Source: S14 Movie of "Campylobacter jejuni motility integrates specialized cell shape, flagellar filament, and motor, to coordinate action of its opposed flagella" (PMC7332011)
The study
The authors examine how C. jejuni 81-176, a helical bacterium with one flagellum at each pole, swims, using high-speed video of labelled flagella, mutants and population-level assays of movement in an oxygen gradient (aerotaxis).

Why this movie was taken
It is one of a pair of preliminary recordings, wild type and mutant filmed separately, made before a two-colour competition assay. By file order and caption text this is the Δpgp1 mutant, which lacks a peptidoglycan-processing enzyme and has straight rather than helical cells; the caption heading names wild type for both, so the strain is slightly uncertain. Cells are unlabelled: low-magnification (10×) dark-field, single panel, grey levels show scattered light only. The chamber is made of coverslips and double-sided tape; oxygen is higher at the taped border. The medium is not stated for this movie. Captured at 1 frame/s; the file has 250 frames for a stated 500 s, so about 2 s per frame. Field 1250 × 780 µm; no printed clock or scale bar.

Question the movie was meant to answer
How does the population of cells distribute itself relative to the chamber border over time, if it changes at all?

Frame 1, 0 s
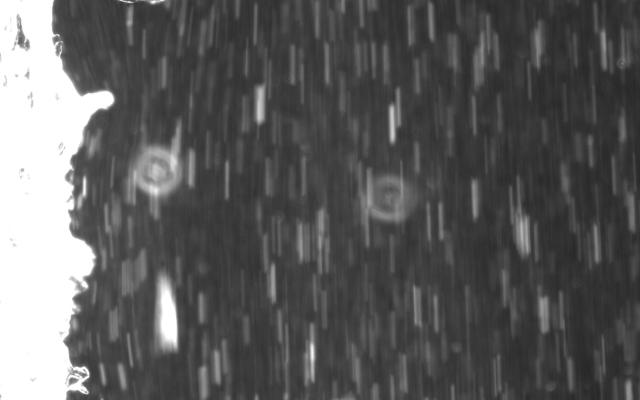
The system is a population of *C. jejuni*, probably the straight-bodied Δpgp1 mutant, beside a taped chamber edge where oxygen is higher. Each cell normally carries a flagellum at both poles. Known work shows that the leading filament can wrap around the body while the lagging one pushes, and that the poles exchange roles when the cell reverses. Pgp1 trims peptidoglycan peptides to give the helical shape, so its loss could affect swimming by changing how body and filaments interact. *C. jejuni* is a microaerophile: it respires oxygen but is harmed by too much. Respiring cells should help build the oxygen gradient, and energy taxis, which in this species involves CetA/CetB, can bias swimming toward a favourable level. The experiment asks whether enough cells move this way to redistribute the population relative to the border.

At present, bulk flow is carrying everything suspended in the chamber, probably left over from filling. The tracks are parallel and similar in length, and bend only near the irregular tape edge, whereas independent swimmers would head in many directions. Many of the bright tracks are probably clumps or debris rather than single cells, which should scatter little light at this magnification. Suspended material is scattered across the field with no band along the border, so no aerotactic response is visible yet, and this flow hides any swimming.

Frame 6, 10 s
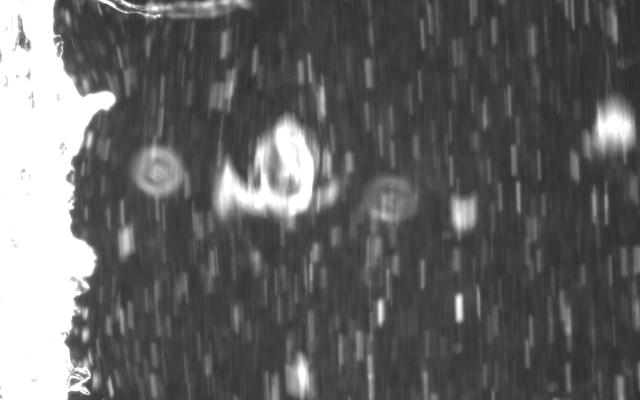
Bulk flow still overrides swimming. Large aggregates appear, cross and leave within one 2 s interval; two masses seen at 4 s and 8 s are gone by the next frame. If they left with the stream, it runs at a few hundred µm/s, well above the tens of µm/s typical of *C. jejuni* swimming. Cells and clumps therefore drift along the border in tracks that are still parallel and about a fifth shorter than at the start, so the flow is beginning to slow.

The flow replaces the cells in view every few seconds, so no cell stays long enough to drift far toward a preferred oxygen level, and respiration can hardly deplete oxygen locally. No border band forms. The looped mass now in view is probably matted cells or debris shed from the filling; the contrast, scattered light, cannot distinguish them. A bright-edged structure has extended beside the tape and stayed, so it may be lodged debris or an air–liquid edge. If air, it could be a second oxygen source.

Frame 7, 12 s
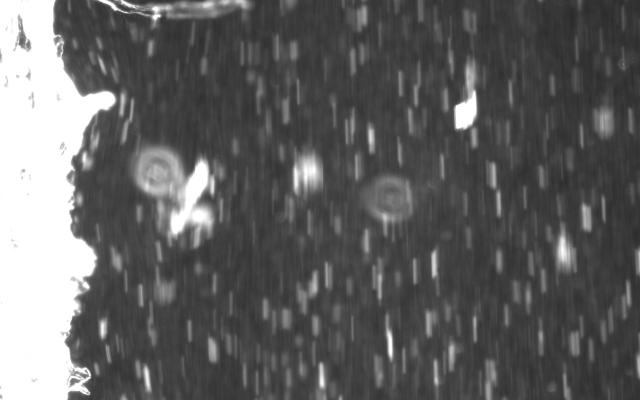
Flow still dominates, and the population shows no redistribution toward or away from the border. The looped mass has left within one interval, and a smaller, elongated aggregate now lies nearer the tape. Its different shape suggests a new arrival, although a flexible mass that folded and turned cannot be excluded.

The suspended particles, probably clumps more than single cells, still make parallel tracks of similar length both near the border and far from it. Beside the tape's projection the tracks tilt to follow its outline, as expected of material carried by fluid around an obstacle. Cells steering by oxygen would instead show a bias across the stream, toward or away from the edge, and none is evident. The tracks have shortened again, to roughly two thirds of their length at the start, so the flow continues to slow.

The flagella may well be turning, but any swimming is hidden within the larger drift. This therefore says nothing yet about whether straight-bodied cells can perform aerotaxis. The bright-edged structure by the tape stays put, so it is lodged or attached.

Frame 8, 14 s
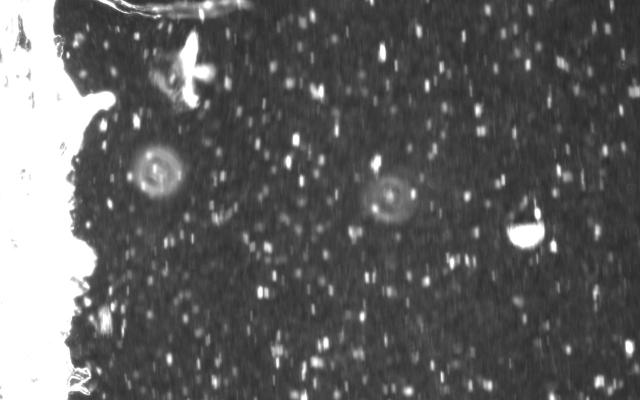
The bulk flow has slowed sharply, bringing the system closer to the point where the cells' own swimming could matter. Particles that drew long streaks at 12 s now appear as short dashes or near-points, both by the border and far from it. This simultaneous change points to falling fluid speed, probably as pressure left from filling relaxes, and says nothing about the flagellar motors, because most of these bright particles are probably passive clumps.

The elongated aggregate with a side lobe near the tape appears to be the same one as before, turned and carried about 240 µm along the border. That averages roughly 120 µm/s, still faster than typical *C. jejuni* swimming. The remaining dashes mostly share the flow's orientation, so any swimming is still masked. Cells show no enrichment or depletion beside the tape. If the slowing lasts, cells will stay in place longer, giving respiration time to steepen the oxygen gradient and aerotaxis time to act.

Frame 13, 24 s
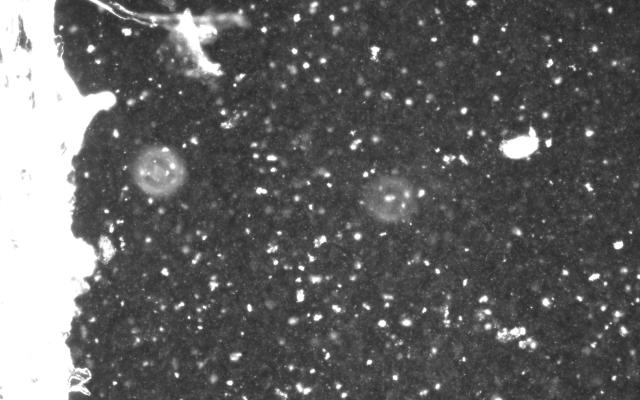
The bulk flow has nearly died away, so the cells' own swimming should now be able to outpace the drift. One large mass far from the tape travels about 57 µm/s from 14 to 16 s, then about 15 µm/s, and only about 3 µm/s by 24 s. This smooth decay fits pressure from filling relaxing against viscosity.

Most bright particles keep their spacing as they drift together, so they are being carried passively. Many look around 10 µm across, large for single *C. jejuni*, so they are likely clumps or debris. The finer, dimmer grain now resolved between them probably includes the single cells, but 2 s steps cannot show whether these swim.

The aggregate near the tape stopped early, against the bright-edged structure, while a neighbouring clump kept drifting, so it has probably snagged.

No band or cleared zone follows the border yet, and the fine haze is equally dense beside the tape and several hundred µm from it. With the fluid nearly still, respiration can now begin shaping a stable oxygen gradient.

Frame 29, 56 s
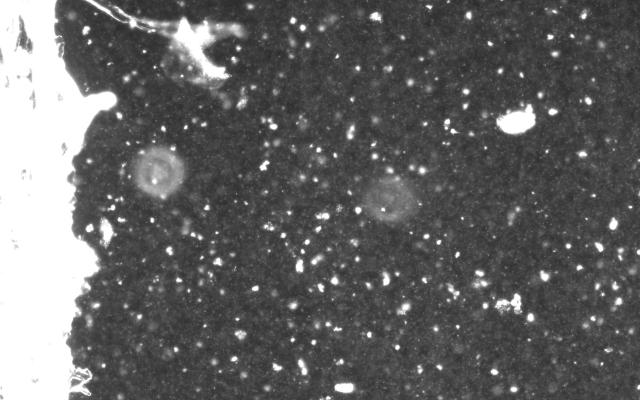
The cells now share nearly still fluid, and the first sign of redistribution is a faint thickening of the fine haze at the deepest limit of the view, roughly 1000 µm or more from the tape. There the haze has brightened since about 42 s, by roughly a quarter above the dark level, while the zone beside the tape is almost unchanged. No distinct band or cleared zone has formed. Cells are probably arriving from the deeper chamber out of view, where oxygen supply is poorest.

The large mass far from the tape moves only about 50 µm in 32 s, slowing from roughly 2 to 1.2 µm/s. The fast pressure decay has therefore given way to a slow tail, so a weak second driver such as evaporation or a slight leak is probable. Most bright clumps drift the same way along the border, some slowly turning, which fits passive transport; they do not move toward the tape, so flow does not explain the thickening.

This drift is well below typical *C. jejuni* swimming, so it should no longer prevent cells from steering. Oxygen can diffuse roughly 300–400 µm in this time, so supply from the tape should hardly reach the deep haze yet. Individual swimming cannot be traced in the grain.

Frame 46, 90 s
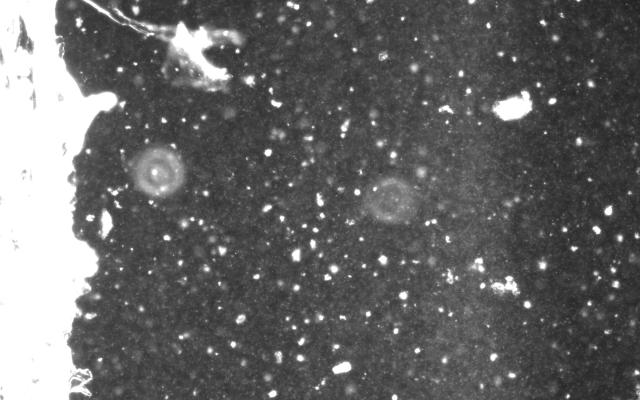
The population is now redistributing: a diffuse band of swimming cells has swept into view from the deeper chamber and lies parallel to the border, its crest roughly 760 µm from the tape, with a cleared zone on its deeper side. The haze thickens at the deepest limit of the view by about 60 s, then darkens there as the band passes toward the tape. From 72 to 90 s its deep edge advances about 6–7 µm/s, while the large mass drifts mainly along the border at under 1 µm/s. The band also passes the clumps without sweeping them along, so flow cannot account for it. This supports the fine haze being mostly single swimming cells and the bright particles being passive clumps or debris.

Respiration has probably exhausted oxygen deep in the chamber first, creating a moving boundary that biases cells toward the edge. The front's speed reflects net migration and the moving gradient, not individual swimming speed. If this is Δpgp1, straight cells can still perform aerotaxis. Where the band began is outside the view. The haze beside the tape is only about a tenth denser than at 24 s, so enrichment there is slight.

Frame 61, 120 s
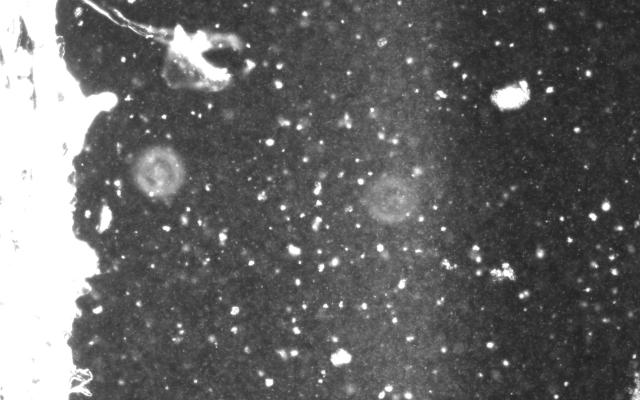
The swimming cells keep migrating toward the oxygen-rich border as a coherent band, which has grown denser. Its crest now lies roughly 620 µm from the tape, and its deep edge has advanced about 135–145 µm in 30 s. That averages about 4.5 µm/s, already slower than the 6–7 µm/s before, and it falls within the interval to about 4 µm/s. The zone behind has widened and darkened as fine cell haze leaves it, while clumps remain there, drifting mainly along the border. This strengthens the case for active migration rather than flow.

The cells are probably following an oxygen boundary that their own respiration drives outward: as the band consumes oxygen, the most favourable level shifts toward the supply. The band runs nearly straight although the tape edge is jagged, as expected if diffusion smooths the gradient over hundreds of µm. Faint grain left behind may be non-motile or oxygen-starved cells.

The haze beside the tape has also begun to rise, to about a quarter above its level at 24 s, so some cells are probably moving ahead of the band into the most oxygenated zone rather than avoiding it.

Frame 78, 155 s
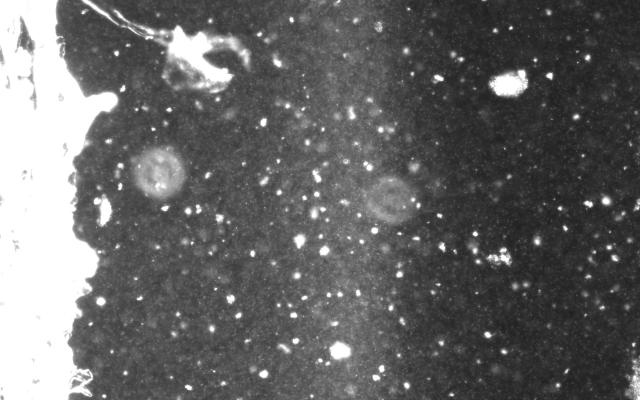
The swimming cells continue toward the oxygen-rich border, and the band is slowing. Its crest now lies roughly 530 µm from the tape, and its deep edge has advanced about 95–100 µm in 35 s, near 3 µm/s compared with about 4.5 µm/s before. The band has not tightened: its two flanks advance by similar amounts and it stays about 160 µm wide. The deep edge has reached the stationary out-of-focus disc the band once surrounded. The large mass drifts only about 0.7 µm/s along the border, so flow still cannot explain the advance.

Slowing would be expected as cells approach their supply: the oxygen gradient steepens, more oxygen reaches the front, and the boundary should settle where inward diffusion balances respiration. That balance is inferred, since oxygen is not measured here.

The tape-side zone keeps gaining cells. Haze beside the tape is about 10% denser than at 120 s and about a third denser than at 24 s, while the deep interior loses haze. Cells are therefore spreading ahead of the band into the zone where oxygen should be highest, with no sign that they avoid it.

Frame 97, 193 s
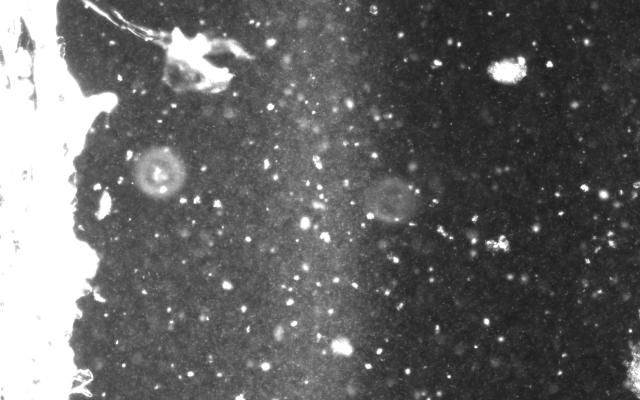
The cells' advance toward the oxygen-rich border has slowed further. The band's crest lies roughly 460 µm from the tape, and its deep edge has moved only about 60 µm in 38 s, near 1.5 µm/s, without an obvious pause. Clumps within the band still drift along the border rather than with it, so the cells are migrating through nearly still fluid.

The slowing fits an oxygen boundary approaching balance between inward diffusion and respiration, though oxygen itself is unmeasured. The band is only slightly narrower, about 145 µm, and remains diffuse.

Its flanks differ. Cell haze drops sharply to a dark interior on the deep side but falls on the tape side only to a populated plateau. That plateau is rising: haze beside the tape is about 12% denser than at 155 s. Probably cells respond strongly as oxygen runs short but only weakly where it is ample, so those that pass ahead of the band wander freely toward the tape; strong avoidance of high oxygen is not apparent at this stage.

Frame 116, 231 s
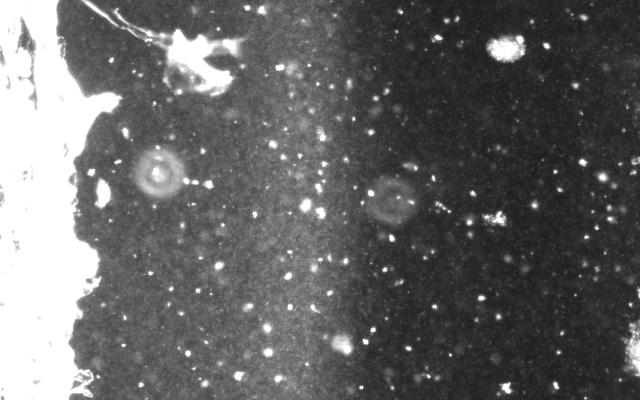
The swimming cells are still edging toward the oxygen-rich border, but the advance is nearing a standstill. The band's crest now lies roughly 420 µm from the tape, and its sharp deep edge has moved about 35 µm in 38 s, near 1 µm/s, continuing the decline. The edge has drawn level with a bright, nearly stationary clump that was inside the band, so the cells are withdrawing past it rather than being carried by fluid.

The passive clumps drift along the border at about 1.1 µm/s, faster than the 0.7 µm/s before, so the background flow is not simply dying away. They move only a few µm toward the tape, too little to explain the band's shift.

The deceleration still fits respiration coming into balance with oxygen diffusing inward. Meanwhile cells keep accumulating between band and tape: haze there is about 10% denser than at 193 s, so the band stands out a little less. With no cleared zone and a rising density, the cells show no strong avoidance of the oxygen present there.

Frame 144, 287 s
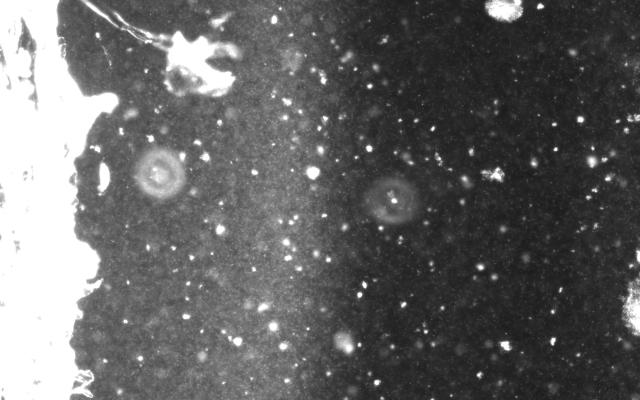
The swimming cells are close to settling at a standing distance from the oxygen-rich border. The band's crest lies roughly 390 µm from the tape, and its deep edge has moved only about 40 µm in 56 s, near 0.7 µm/s. It has now receded some 40 µm past the nearly stationary clump it had drawn level with.

The band also merges into its surroundings: its peak barely grows, while the haze on the tape side is about 11% denser than at 231 s, so the peak stands out less. Cells are spreading toward the border as well as holding the boundary, as expected if a swimmer that senses little change in ample oxygen wanders freely there. The deep side stays dark, so few cells return to the probably oxygen-poor interior.

Passive clumps drift along the border at about 1.2–1.6 µm/s, faster than before, but only a few µm toward it, so flow still cannot explain the band's position. A near-balance between respiration and oxygen diffusion remains the likeliest, though unmeasured, explanation.

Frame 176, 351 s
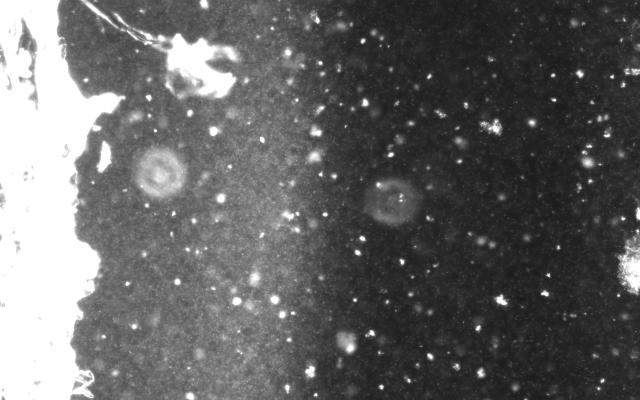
The swimming cells have not quite stopped: the oxygen-side population is still creeping toward the border. The deep edge recedes about 25–30 µm in 64 s, near 0.4 µm/s, leaving the nearly stationary clump clearly inside the dark zone. Other clumps drift along the border at about 1–1.4 µm/s but mostly only a few µm across it, so this remains largely migration.

The band is turning into a plateau bounded by one edge. Its crest has flattened into a broad maximum about 250–360 µm from the tape, and the haze beside the tape has risen a further 10%, to about twice its density at 24 s, while the deep side stays dark. Cells are probably turned back where oxygen runs short but roam freely where it is ample.

Oxygen should diffuse 400 µm in roughly a minute, so the lingering creep probably reflects cells still redistributing toward the tape: as they do, they respire oxygen sooner and shorten its reach. That feedback is inferred. No cleared zone has formed beside the tape.

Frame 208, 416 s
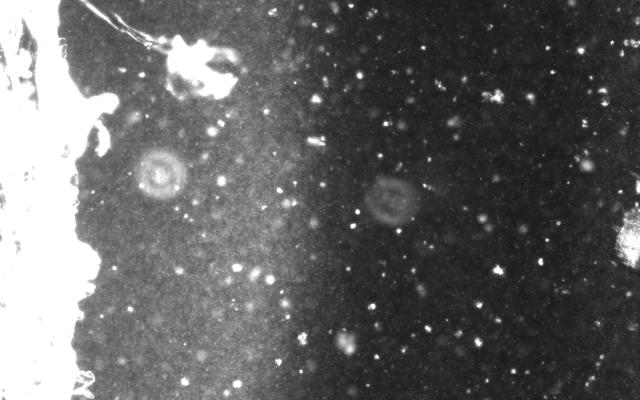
The swimming cells now hold a nearly stationary distribution: a populated zone reaches from the oxygen-rich border to one deep edge, with a dark, depleted interior beyond. In 65 s that edge recedes only about 20–25 µm, or roughly 0.3–0.4 µm/s, to about 430 µm from the tape. The broad crest lies nearer the tape, about 250–320 µm from it, so the edge is no longer a separate band but the shoulder of a plateau.

Several passive clumps near the edge also shift 5–15 µm toward the border while drifting along it at about 0.6–1 µm/s. Flow could therefore explain part of this last creep, unlike the faster migration earlier. The tape-side haze is still filling, by just under 10% in this interval, so cells have not finished redistributing within the zone.

Without ongoing behaviour, random swimming should spread cells into the interior and blur the edge. Its persistence suggests that cells keep turning back, or lose motility, where oxygen runs short; individual tracks are unresolved. Haze still reaches the tape and grows there, so strong avoidance of high oxygen remains unsupported.

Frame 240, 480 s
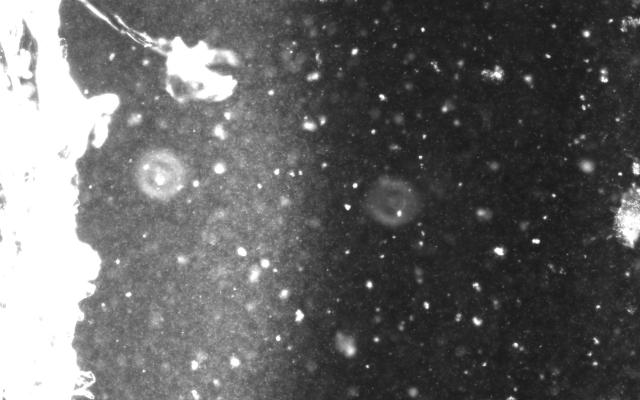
The swimming cells have reached an approximately steady distribution. Their populated zone still extends from the oxygen-rich border to the same deep edge, which shifts only about 10–15 µm in 64 s, close to the uncertainty of so diffuse a boundary. The broad crest stays roughly 280 µm from the tape, and the interior is no darker or fuller than before. The populated zone itself still gains slightly, by about 5%, so a small net supply of cells or a little further packing continues.

Most clumps drift along the border at about 0.5–0.7 µm/s, with small mixed shifts across it, while a few stay fixed and are probably stuck to the glass. Flow therefore cannot be holding the edge. Unbiased swimmers would probably blur it by 100 µm or more in this time, so cells leaving the zone must be turned back or replaced, or be immobile beyond it. Respiration balanced by inward oxygen diffusion remains the likely but unmeasured cause.

If this is Δpgp1, straight cells can carry out collective aerotaxis; whether they do so less efficiently than helical cells needs comparison with wild type.

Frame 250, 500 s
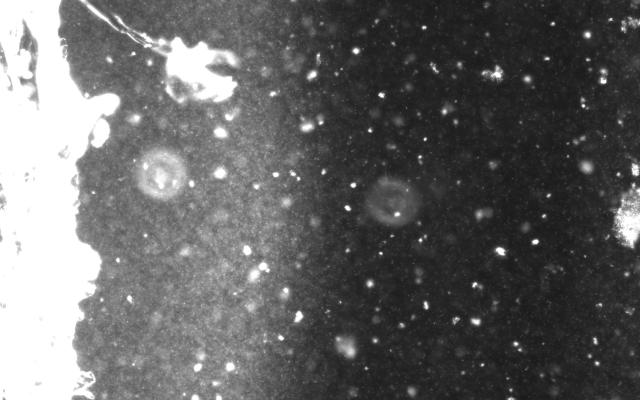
The population holds its steady distribution to the end of the recording: over these 20 s neither the deep edge, about 415 µm from the tape, nor the broad crest, near 280 µm, shifts measurably. The drift along the border has now died away, while individual clumps move up to about 10 µm, a few slightly more, in mixed directions, too far for ordinary Brownian motion of bodies this size. They do so on both sides of the edge, so stirring by swimmers cannot be the whole cause; weak flows differing with depth are probable, but would not by themselves keep the edge sharp.

Cell haze beside the tape has more than doubled since 24 s, yet it is still about 20% thinner than at the crest. The haze was nearly uniform there at 24 s, so uneven illumination is unlikely to explain this. It suggests a mild preference for intermediate oxygen, as expected of a microaerophile, or a zone that has not quite filled.

The population therefore did redistribute: a band migrated toward the border from the deeper chamber, stalled short of it and filled the zone ahead, most likely where respiration balances oxygen supply. If this is Δpgp1, helical shape is not essential for that response.

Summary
*C. jejuni* swims with its polar flagella, and energy taxis can bias that swimming toward favourable oxygen; respiring cells probably shape the gradient themselves. From 0 to about 14 s, filling flow carried everything along the border and masked swimming. By 24 s it had nearly stopped and the fine haze, probably single swimming cells, was unpatterned. From about 42 s the haze thickened at the deepest limit of the view, and a diffuse band then swept in from the deeper chamber, its crest roughly 760 µm from the tape at 90 s. It left a depleted interior and slowed steadily: about 6–7 µm/s at 72–90 s, 4.5 µm/s by 120 s, 1.5 µm/s by 193 s, 0.7 µm/s by 287 s. Passive clumps drifted mainly along the border, so flow cannot explain this advance. Meanwhile haze between band and tape rose continuously, more than doubling, so the band became a plateau. From about 416 s the distribution was nearly steady: deep edge about 415–430 µm from the tape, broad crest near 280 µm, slightly thinner haze at the tape. Haze summed over the view stayed within about 20%, so cells were mostly moved rather than gained or lost. A balance between respiration and inward oxygen diffusion would explain the stall, but oxygen was not measured.

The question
The movie clearly shows that the population redistributes. It is unpatterned once flow subsides (24 s), thickens at the deep limit (42–60 s), advances as a band while slowing (72–287 s), fills the zone ahead of it (from about 90 s), and holds nearly steady with its edge short of the border (416–500 s). The frames at 24, 90, 155, 287 and 500 s show this best.

It answers only partly why. Aerotaxis fits well, and the non-chemotactic ΔcheY cells in the paper's control recording form no advancing front. Oxygen is unmeasured here, individual swimming is unresolved, and another edge-derived signal is not excluded. If this is Δpgp1, helical shape is not essential; in soft agar the mutant's motility defect is slight (PMC3310789). The paired wild-type recording starts with a band already in view and comes within about 100 µm of the tape by 160 s, but another wild-type recording stalls roughly 280 µm out. Stalling alone therefore does not identify the strain, and relative efficiency needs the two strains in one chamber.

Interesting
1. The band arrives from the deeper chamber and slows as it nears the border. Cells may create the gradient they follow. Fairly confident of the pattern, moderately of the cause. In *Azospirillum*, a model places the aerotactic band by cell density, oxygen supply and respiration, not swimming speed (PMC6525433). Test: image an oxygen sensor while varying cell density or external oxygen; denser suspensions should stall closer to the border.

2. Cell haze falls sharply on the deep side but only gently toward the tape, where it keeps rising. Cells may respond strongly to low oxygen and weakly to excess, or lose motility when oxygen runs out. CetZ is proposed to steer cells away from high oxygen (PMC3558505), which could explain the slight thinning beside the tape. The asymmetry is clear; the mechanism is uncertain. Test: track single cells at higher magnification across the band, with CetA/CetB and CetZ mutants, then readmit oxygen to the interior.

3. Faint grain and clumps remain in the depleted interior. Some may be non-motile, starved or aggregated cells that cannot join the band, or simply debris. Low confidence. Test: viability staining, labelled flagella and a non-motile mutant mixed in as a passive control.

